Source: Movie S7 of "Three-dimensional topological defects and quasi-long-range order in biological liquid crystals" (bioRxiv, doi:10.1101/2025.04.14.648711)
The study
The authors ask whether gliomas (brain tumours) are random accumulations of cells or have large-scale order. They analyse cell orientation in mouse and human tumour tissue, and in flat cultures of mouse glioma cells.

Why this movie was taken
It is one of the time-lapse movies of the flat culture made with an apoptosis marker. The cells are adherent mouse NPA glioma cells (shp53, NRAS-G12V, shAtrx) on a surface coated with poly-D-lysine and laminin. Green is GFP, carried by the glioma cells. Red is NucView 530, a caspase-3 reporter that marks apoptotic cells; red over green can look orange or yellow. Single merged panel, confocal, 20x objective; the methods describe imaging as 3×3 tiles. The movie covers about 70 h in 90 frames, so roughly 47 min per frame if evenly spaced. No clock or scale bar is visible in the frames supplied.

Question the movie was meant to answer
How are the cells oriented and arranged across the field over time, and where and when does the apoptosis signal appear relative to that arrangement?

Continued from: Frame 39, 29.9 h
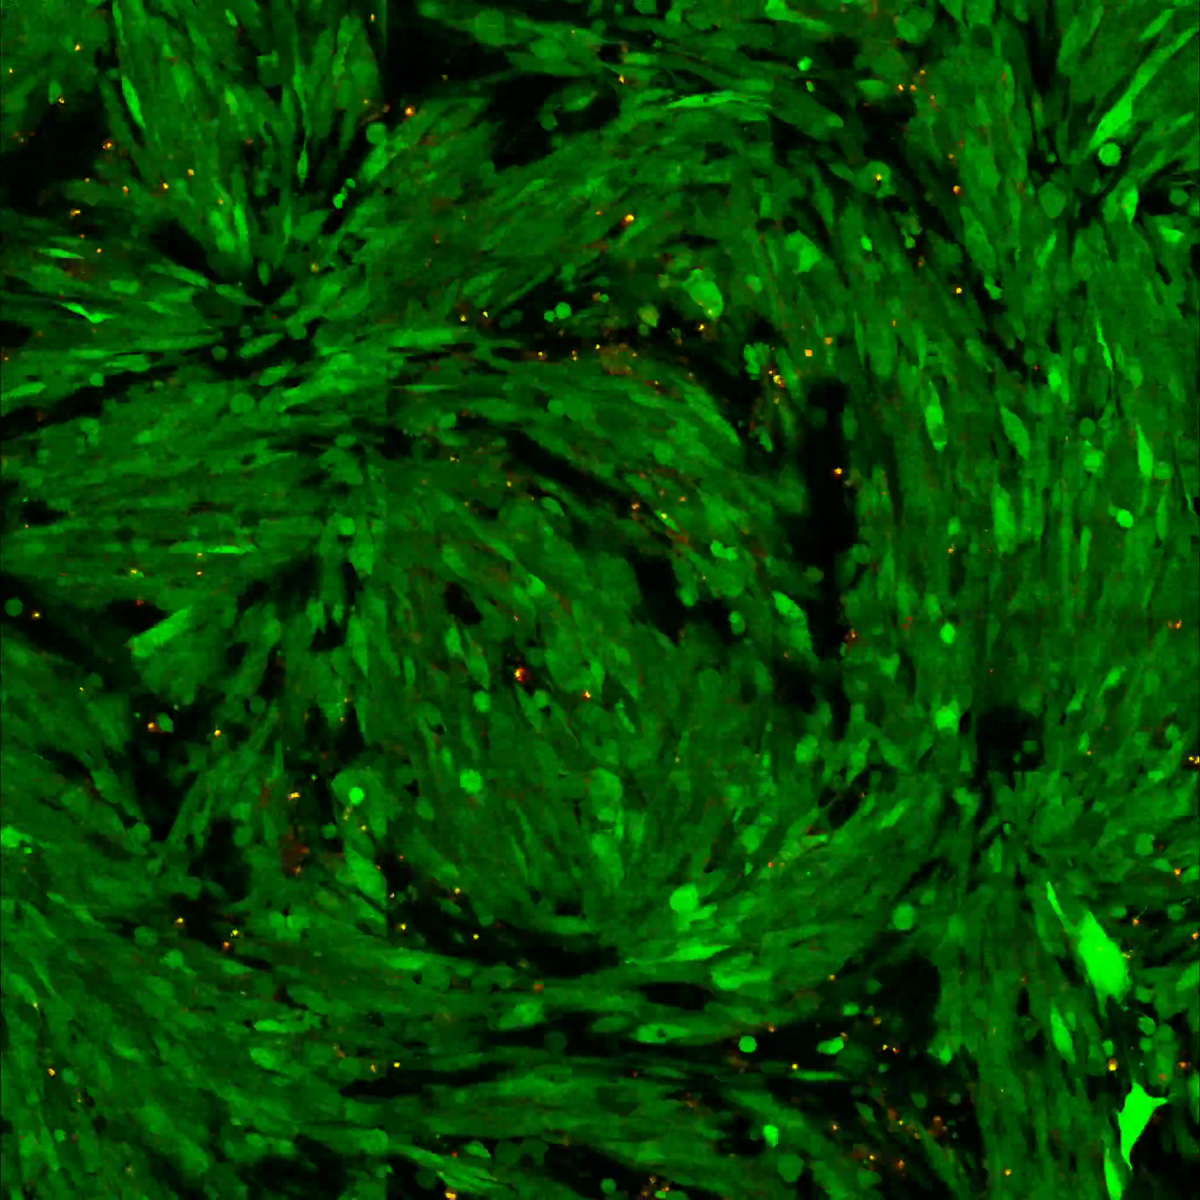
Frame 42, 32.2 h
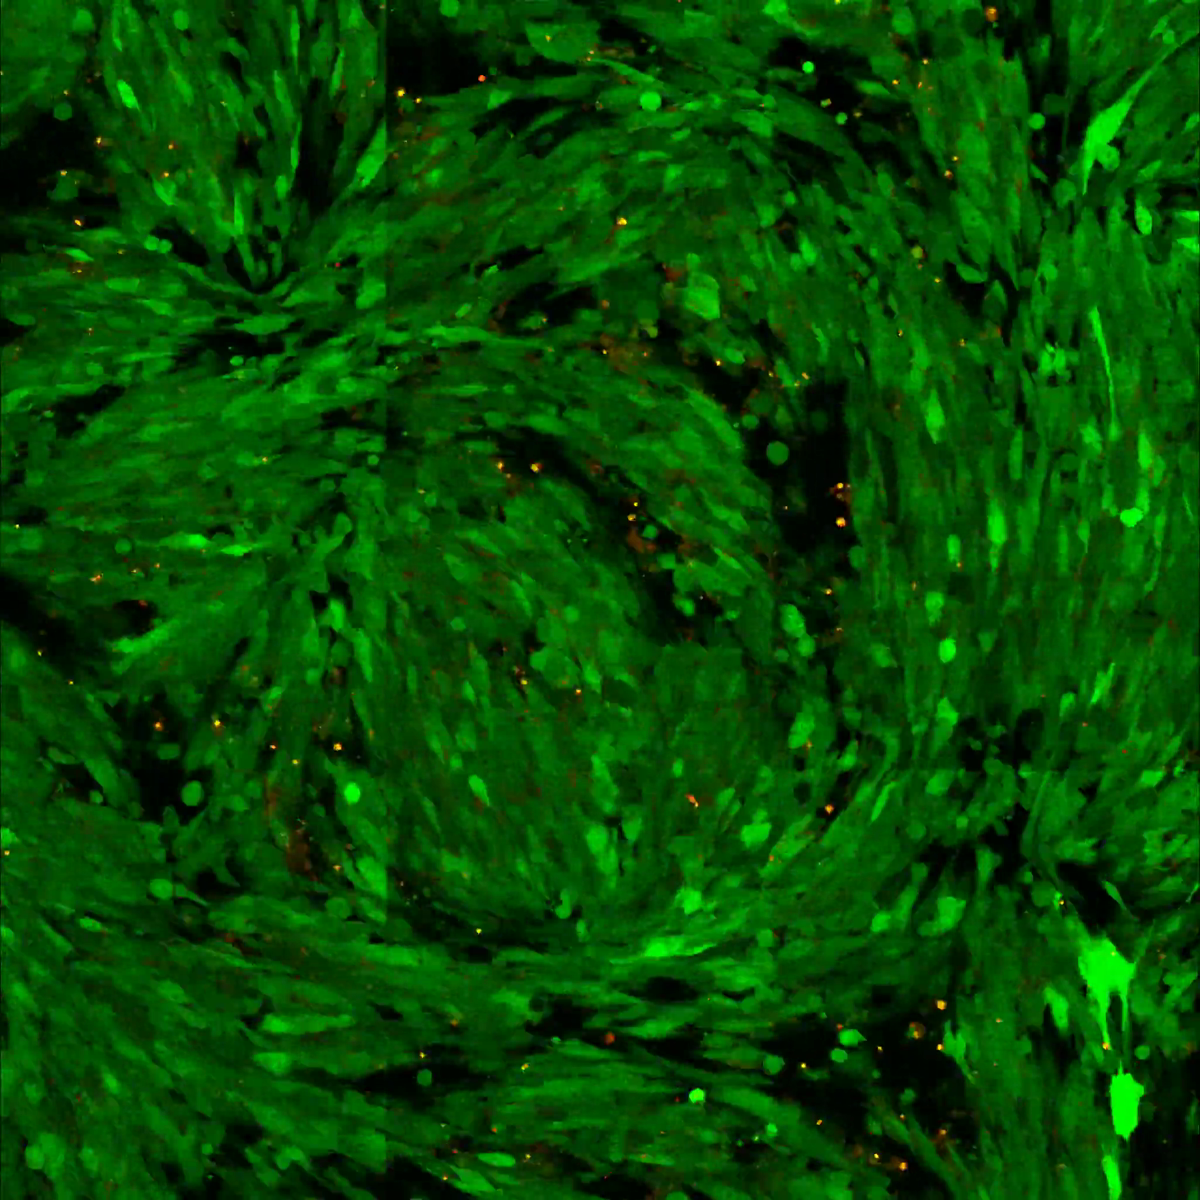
The cells are steadily covering free substrate while their streams keep their directions: nearly empty area drops by about a quarter in this interval and is close to half its 27.5 h value. Filling is uneven. At the fan-like junction, a rounded cell enters the hole above the core at 30.7 h and several small cells occupy it by 32.2 h, while the core and a cleft beside it open below. The curved band spreads into the clearing along the vertical stream, and the cleft under the whorl's pointed end nearly closes. Cells are probably crawling from packed streams into free substrate, with spreading or proliferation also possible.

The large bright body shortens its core-facing process and, from 30.7 h, grows two long ones the opposite way, so its polarity toward the focus was temporary. One process reaches a nearly stationary NucView spot beside the distant bright mass, suggesting contact with debris; its interior remains unlabelled.

NucView spots regroup in the whorl's upper cleft and beside the widening upper part of its gap, where rounded cells also collect. The earlier thinning there was therefore short-lived. Brighter spots border the shrinking clearing, consistent with local death or swept debris, without a culture-wide rise.

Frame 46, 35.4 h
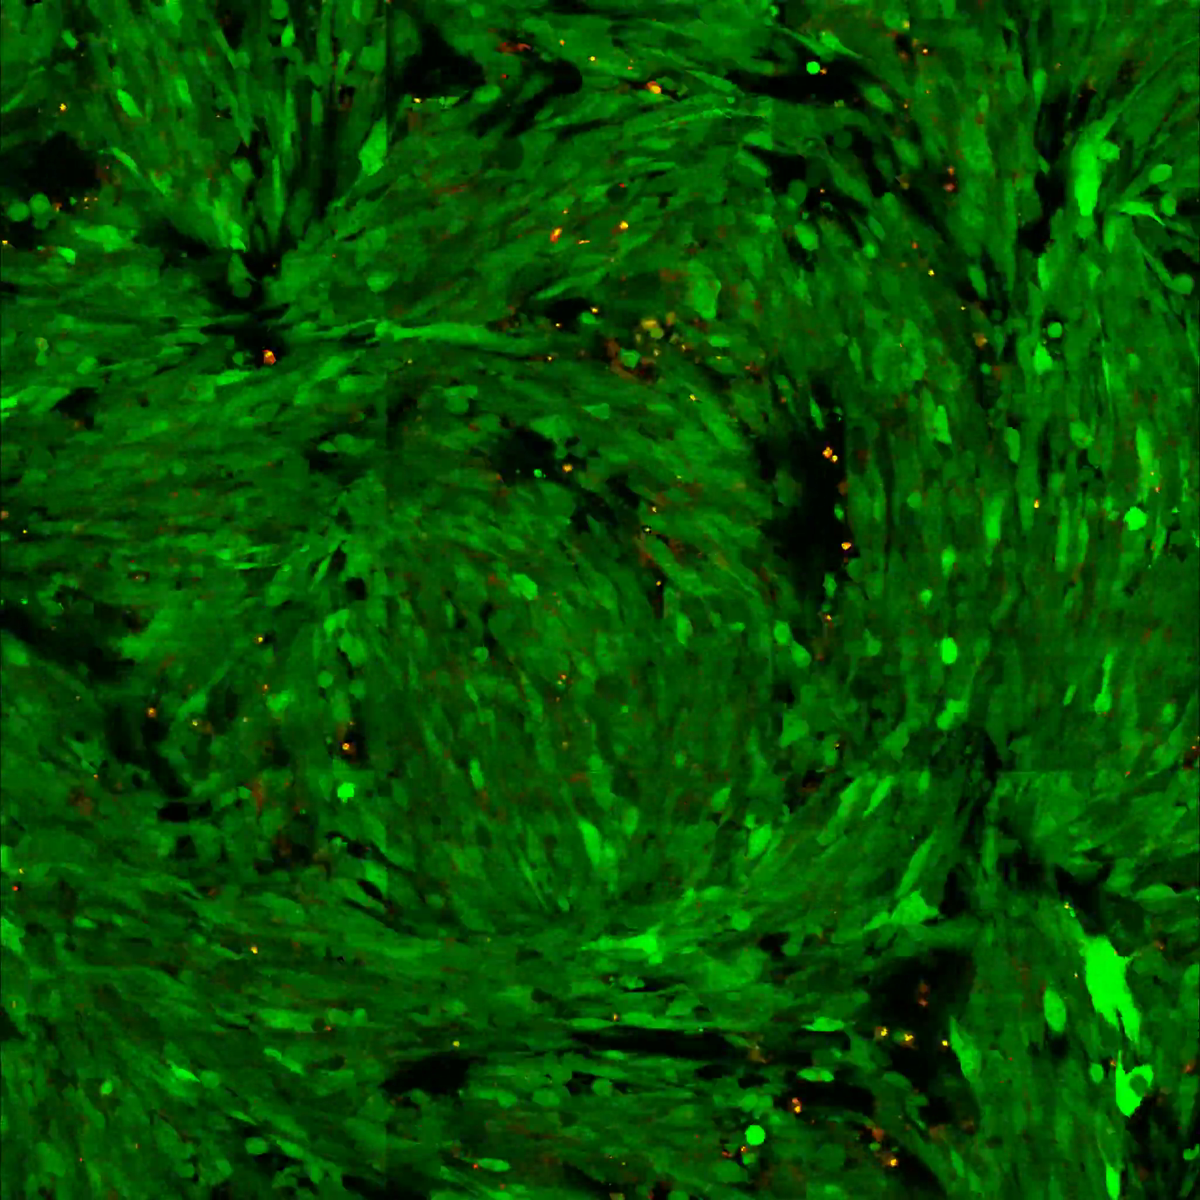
The streams are sealing the fan-like junction while the second fan, on the whorl's opposite flank, loosens again, and the sheet as a whole keeps filling: nearly empty area falls to about 4%. Cells close the hole above the junction's core, leaving only a narrow cleft by 35.4 h, and the curved band reaches across to the vertical stream, enclosing the clearing below as a pocket where three streams of different direction meet. The second fan's core meanwhile darkens and widens from 33.8 h. Local filling and opening without loss of direction still fits crawling plus stream tension.

The large bright body shortens its paired processes and tapers toward them. The distant bright mass curves around a dim round body by 35.4 h, perhaps wrapping a neighbour or forming a vacuole.

NucView spots hold position in the enclosed pocket, consistent with stranded debris, and fade as cells fill the whorl's upper cleft. New signal also appears within the packed arc above the whorl from about 33.8 h and beside the second fan's core at 35.4 h, so caspase activity isn't confined to gaps.

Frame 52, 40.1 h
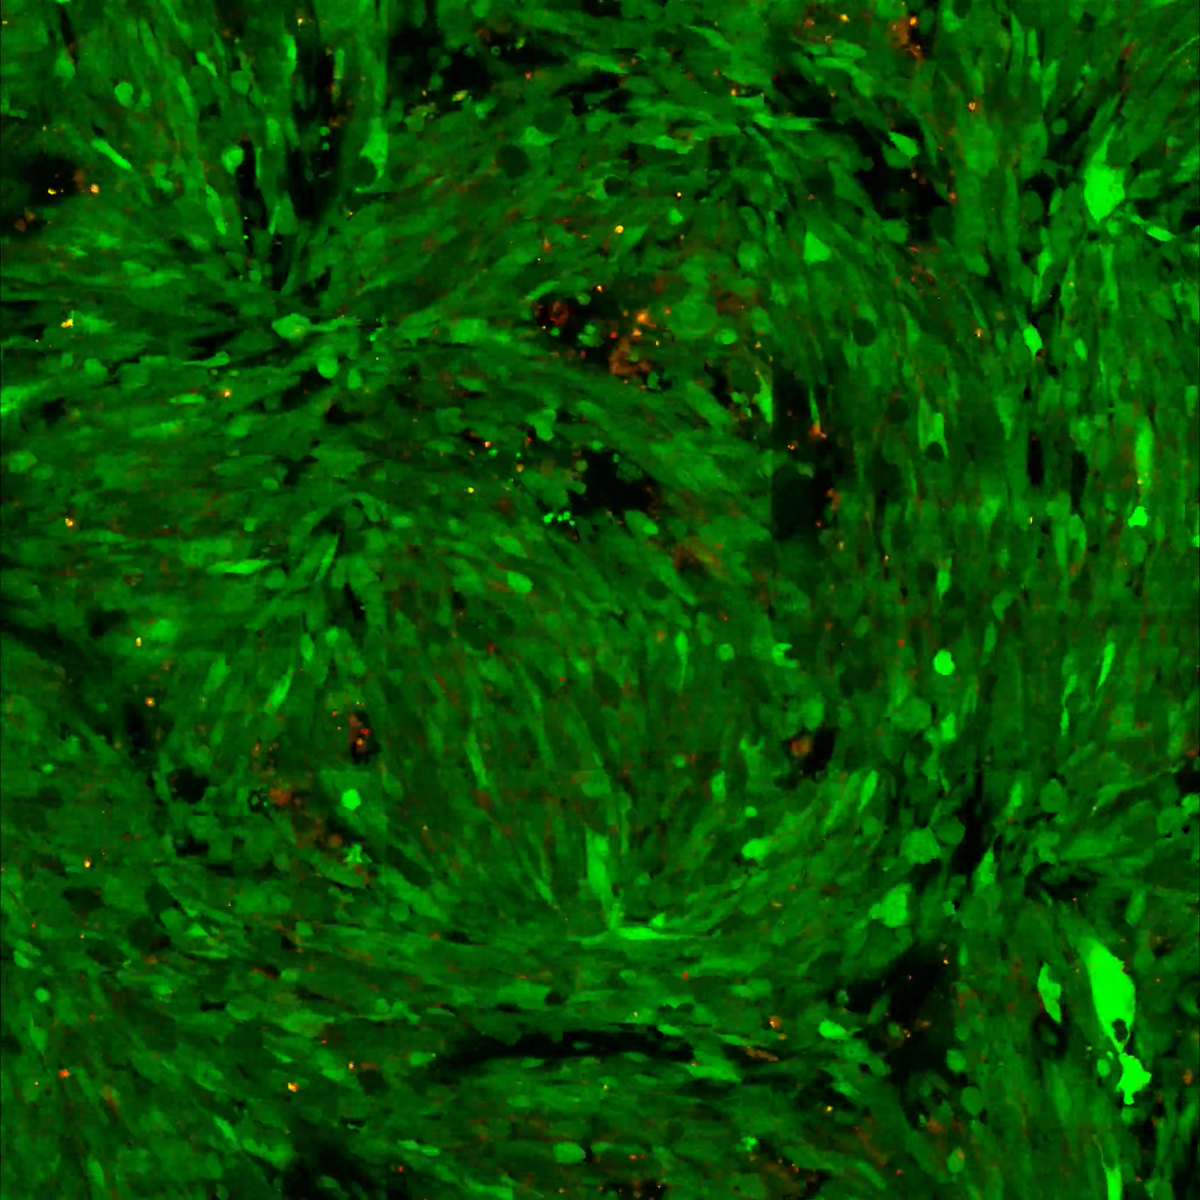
Caspase-3 activity is rising again across the culture, with bright NucView spots up by about 40%, and is densest around the whorl, where small openings form in packed streams. In the arc above it, NucView bodies noted earlier gather into a dense patch, and an adjoining small gap widens around them by 40.1 h. These bodies keep NucView signal with less GFP, probably because dying cells leak cytosolic GFP. Here death probably helps enlarge a gap. In the whorl's upper cleft, NucView spots increase by 37.0 h, then a hole with bright GFP fragments remains. On its lower flank near the junction, a pit opens by 38.5 h before a conspicuous NucView body appears, but weak signal was already nearby. A narrow slit along the cells of the vertical stream also opens by 38.5 h with almost no NucView inside, so the order isn't general.

The second fan's core refills, while the main junction reopens into a cleft; its sealing was temporary. The gap beside the vertical stream narrows.

The distant bright mass keeps only a notch at 36.2 h and is solid by 37.0 h. The large bright body reaches it by closing its paired processes: the slit between them is pinched into dark spaces at 36.2 h and a round one from 37.0 h. The space was therefore probably enclosed between processes rather than formed as a vacuole. The body shows no clear NucView.

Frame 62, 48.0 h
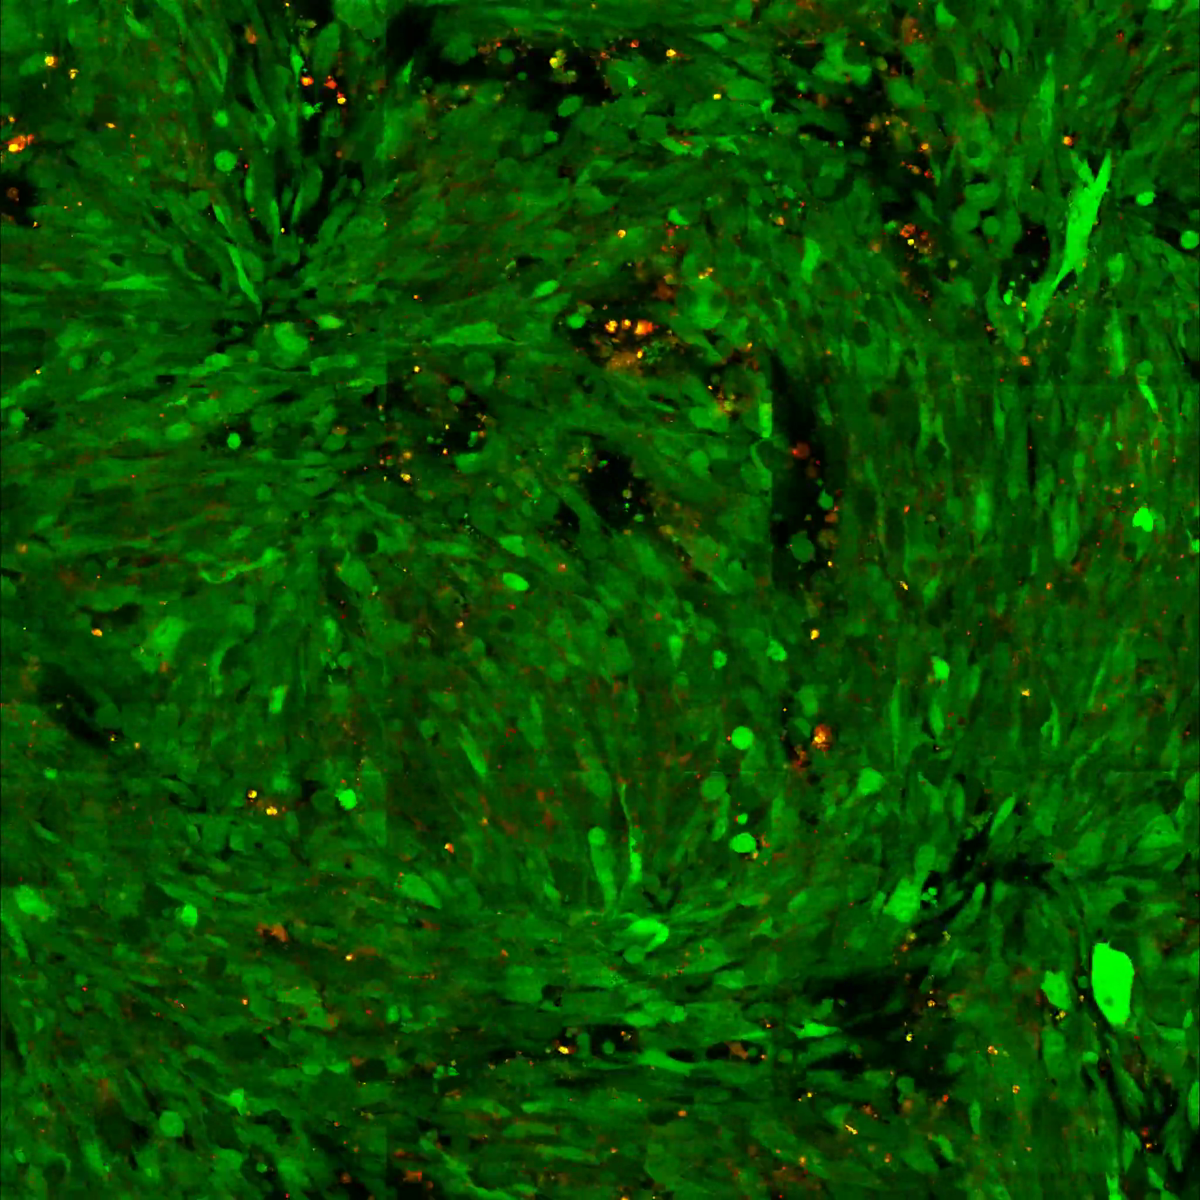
Caspase-3 activity is now rising throughout the sheet, yet living cells can close the space around dying ones. Bright NucView spots about double, in packed streams as well as gaps; the whorl's surroundings gain by about half and the sparsely labelled vertical stream gains most. In the pit on the whorl's lower flank, the dim NucView body becomes intensely bright by 42.5 h, consistent with condensing DNA. Neighbours then fill the pit while the body persists, so death need not leave a lasting hole. The long cleft in the stream below the whorl also fills, trapping NucView remnants. In the arc above, by contrast, NucView bodies brighten inside a persistent gap, and by 45.6 h another spotted opening appears beside the whorl's upper cleft.

The distant bright mass dies abruptly. Between 40.1 and 40.9 h it loses its GFP within one frame interval, and diffuse NucView signal takes its place, then fades by about 43–44 h. Membrane rupture during or after caspase activation would release GFP this fast. The neighbouring large bright body barely changes, so retraction into it is unlikely; it becomes compact without clear NucView signal.

The main junction's cleft broadens sideways by 45.6 h, holding an intense NucView body only at 44.8 h, probably drifting debris. It then narrows as cells still point inward. Cells also move less between frames than at 10–20 h, as expected when a sheet fills and crowds.

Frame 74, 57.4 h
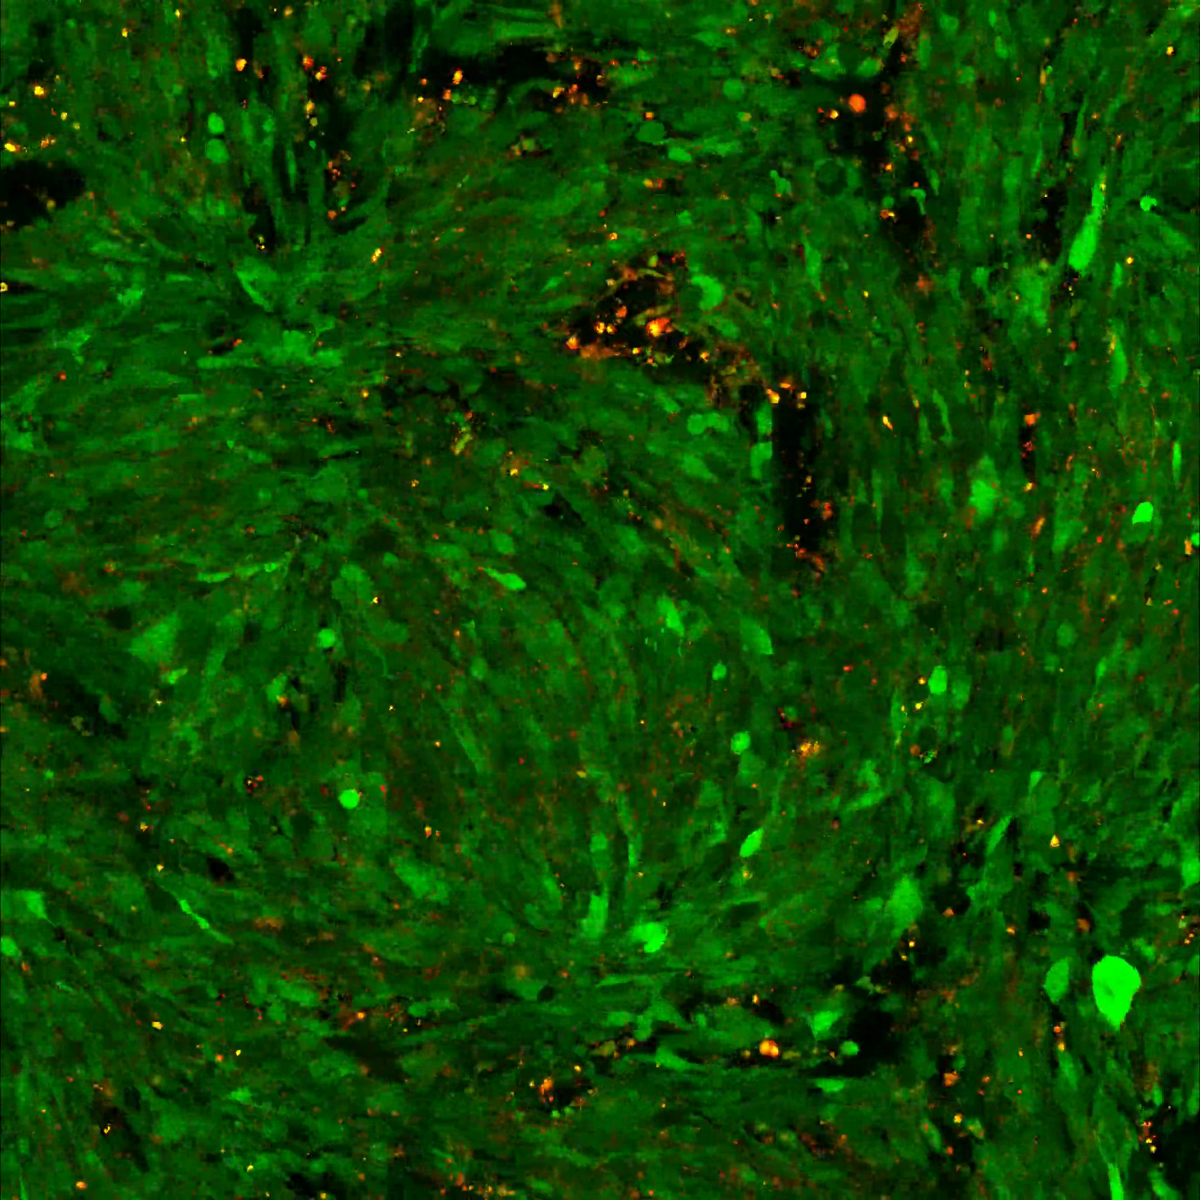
Caspase-3 activity keeps accumulating at established openings and, increasingly, inside packed streams; bright NucView spots rise by about 60% overall and more than double in the vertical stream. Neighbouring cells heal some gaps and not others. In the arc above the whorl, a persistent gap fills with NucView bodies, and its labelled margin reaches toward the slit beside the vertical stream by 55.8–57.4 h. That slit stays open as its round GFP body disappears by about 51 h and more NucView specks collect there; death is possible, but detachment isn't excluded. A tile seam cuts its whorl-facing edge, so its width is uncertain. In contrast, cells almost close the opening beside the whorl's upper cleft, mainly after 51 h, probably by crawling inward.

Within the packed vertical stream, a narrow slit parallel to the cells has been open for hours with only faint specks inside; a bright NucView body appears in it at 49.6 h and more follow. Here the gap preceded conspicuous signal, so cells may die at its edge or debris may collect in it.

The intensely labelled body on the whorl's lower flank fades into diffuse remnants, consistent with breakdown or clearance.

The main junction's sideways cleft narrows again, but a large NucView body sits at its core at 55.1–55.8 h and is gone by 56.6 h, so the core is no longer spared. The large bright body rounds up without clear NucView signal, so its rounding still isn't evidence of apoptosis.

